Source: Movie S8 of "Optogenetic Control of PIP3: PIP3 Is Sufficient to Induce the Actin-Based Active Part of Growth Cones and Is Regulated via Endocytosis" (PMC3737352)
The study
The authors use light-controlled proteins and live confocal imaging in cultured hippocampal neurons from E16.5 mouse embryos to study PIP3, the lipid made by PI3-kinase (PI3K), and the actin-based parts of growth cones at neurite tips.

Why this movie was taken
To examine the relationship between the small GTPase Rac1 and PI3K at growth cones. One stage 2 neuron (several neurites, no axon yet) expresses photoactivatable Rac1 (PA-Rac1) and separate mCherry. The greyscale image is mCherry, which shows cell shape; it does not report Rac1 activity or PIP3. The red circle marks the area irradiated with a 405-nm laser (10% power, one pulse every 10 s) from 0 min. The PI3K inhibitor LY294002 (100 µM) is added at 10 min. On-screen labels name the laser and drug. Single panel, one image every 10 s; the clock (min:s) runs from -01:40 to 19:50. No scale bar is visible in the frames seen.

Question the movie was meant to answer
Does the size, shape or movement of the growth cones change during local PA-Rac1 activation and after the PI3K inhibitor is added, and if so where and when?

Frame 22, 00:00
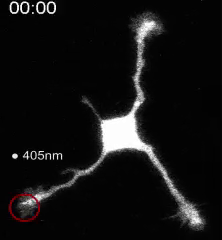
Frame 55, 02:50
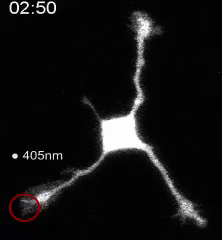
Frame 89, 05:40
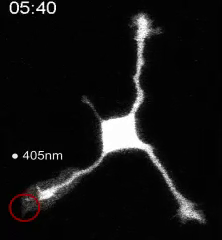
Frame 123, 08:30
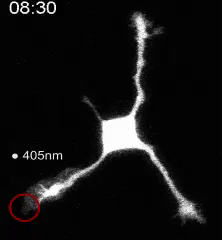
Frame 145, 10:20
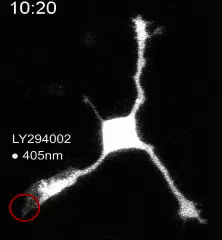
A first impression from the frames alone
The response is spatially inverted: the lit membrane loses area and never advances while unlit membrane behind it spreads. Seen: the veil inside the spot goes from a broad patch (00:00-00:40) to a smaller, fainter triangle (08:00-10:00), while broad lamella grows along the shaft outside the spot from about 01:20. Known: active Rac1 promotes branched actin, and the light-activated state of PA-Rac1 decays slowly enough for some of it to diffuse out of a small spot. Inference: the response to Rac1 may peak at an intermediate dose, with the most strongly lit membrane suppressed; the shaft may hold more unused capacity than an already spread tip; or a relay such as PI3K may carry the signal backward. Local light damage or bleaching of mCherry at the tip could produce part of the contrast, although bleaching alone does not explain new lamella outside the spot.

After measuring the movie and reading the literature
Lit growth cone spreads backward, tip shrinks
In the one cell filmed, while a laser switched on the protein Rac1 at a neurite tip, the tip inside the spot drew back about 2 µm over ten minutes and a wide new sheet spread along the shaft behind it; the tip's far edge had begun to withdraw just before the light came on, so the light is not shown to be the cause of the withdrawal.

The pattern the first reader described is in the pixels, in one cell of one. Inside the laser spot, cell area fell from 290 to 133 pixels over ten minutes of Rac1 activation, while area on the shaft side doubled from 574 to 1184. The new sheet began against the spot and crept toward the soma, and the bright core moved back by about 26 pixels, roughly 10 µm. The tip edge withdrew about 2.4 µm after light onset (scale). Dimming adds to the impression but does not create it: the edge shifts even at half of local brightness, and brightness and area in the spot partly recover after the drug, despite continuing pulses.

The cause is not shown. No light-only, dose or spot-position control exists for PA-Rac1. The tip edge was already receding in the last half minute before light, and both unlit cones shrank by about a fifth, as the paper reports for unlit cones when another is activated by its PI3K switch. Loss in the spot is larger and sustained, so shrinkage across the cell is not the whole story.

Nor is the behaviour general. Under the PI3K switch, lit area rose at 4 of 4 tips measured in three movies, with the caution that those reporters can brighten. In the mid-neurite movie a sheet formed in the spot and left it toward the soma, but the distal side gained area too. The paper says such protrusions do not stay in the lit area, and that PI3K activation enlarges cones but shortens neurites by 2.28 µm, attributed to a volume trade-off and not to photodamage. The simplest account, about 45% likely, is a backward reorganisation of the growth cone: active Rac1 escapes the spot and, with PI3K, widens the shaft while the tip gives up material. Escape, relay and transfer are all inferred.

Local suppression by too much Rac1 remains possible. In other cells Rac1 output peaks about 6 µm behind the edge, but PC-3 cells protrude at the edge lit for PA-Rac1, and there LY294002 barely affects extended sheets, unlike here. Methods state a spot of 15-22.5 µm, wider than the 10 µm circle drawn, so part of the 'unlit' neck may have been lit; the far part of the sheet would still lie outside.

Fig 7A shows the geometry, but the text and Fig 7B report only whole-cone area. What is new is a measurement in one cell.

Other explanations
1. Ongoing tip withdrawal or cell-wide shrinkage not set by the lit dose, with spot placement making the contrast: 25%. For: the edge receded before light; both unlit cones shrank 18-23%; the paper reports unlit cones shrinking when another is activated by the PI3K switch. Against: loss in the spot is larger (54%) and lasts ten minutes. The percentages are not strictly comparable, because the disc covers only the distal part of the lit cone.

2. True local suppression at the highest Rac1 activity (dose optimum or front-localised GAP): 12%. For: in other cells Rac1 output peaks about 6 µm behind the edge, shaped by beta2-chimaerin at the front. Against: PC-3 cells protrude at the PA-Rac1-irradiated edge. PA-Rac1 carries the GAP-resistant Q61L change (established knowledge), so only endogenous Rac1 would be curbed. Untested: no dose series.

3. Bleaching or light damage at the tip: 10%. For: the veil dims, and there is no light-only control for PA-Rac1. Against: the edge moves at half-maximum; brightness and area in the spot rise after the drug under continuing pulses; controls lacking a PI3K-photoswitch part did not shorten under the same light.

4. Actual illumination wider than the circle: 5% as the main cause. The drawn spot is about 10 µm across (29 px), but Methods give 15-22.5 µm, so the nearest 'unlit' shaft may have been lit. The sheet reaches 48-52 px (about 19 µm) from the centre, beyond an 11-µm radius.

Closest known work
Nearest: PMC3737352 (source, opened): same cell; reports cone enlargement under PA-Rac1 and, under PI3K, enlargement with neurite shortening and sheets leaving the spot. What is left as new is only the inside-versus-outside-spot measurement for PA-Rac1 in one cell.
PMC4029798 (opened): PA-Rac1 in PC-3 cells; PI3K needed to start lamellipodia; protrusion occurs at the lit edge, the opposite geometry, and LY294002 does little to extended ones.
PMC6240110 (opened, passages): Rac1 output peaks about 6 µm behind the edge through front beta2-chimaerin; not neurons, not PA-Rac1, and no loss of the lit front in the passages read.
PMC5741660 (opened, passages): growth cones are pulled back 15-20 µm as a spontaneous actin wave approaches, via myosin II; similar tip withdrawal, but the wave travels outward and no Rac1 was activated.
PMC8042924 (opened, my terms found nothing; abstract only): PA-Rac1 ruffles need continuous activation.
PMC4713067 (abstract only): Rac1 inhibition in DRG growth cones.

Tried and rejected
Green-channel area inside the spot steps down at 0:00, probably in part because the coloured ring bleeds into it; redone with luma in a disc that excludes the ring, and the loss remains. Drift, threshold choice, duplicate frames and pure bleaching rejected as full causes. 'No tip loss before light' could not be upheld. A general rule that lit tips shrink is rejected by 4 of 4 lit tips in S4, S5 and S6, though they use a different switch and reporters that can brighten. The measure does return increases elsewhere, so it is not biased to fall. No paper reporting lit-tip loss under PA-Rac1 in neurons surfaced in 8 searches, which cover only open titles and abstracts.

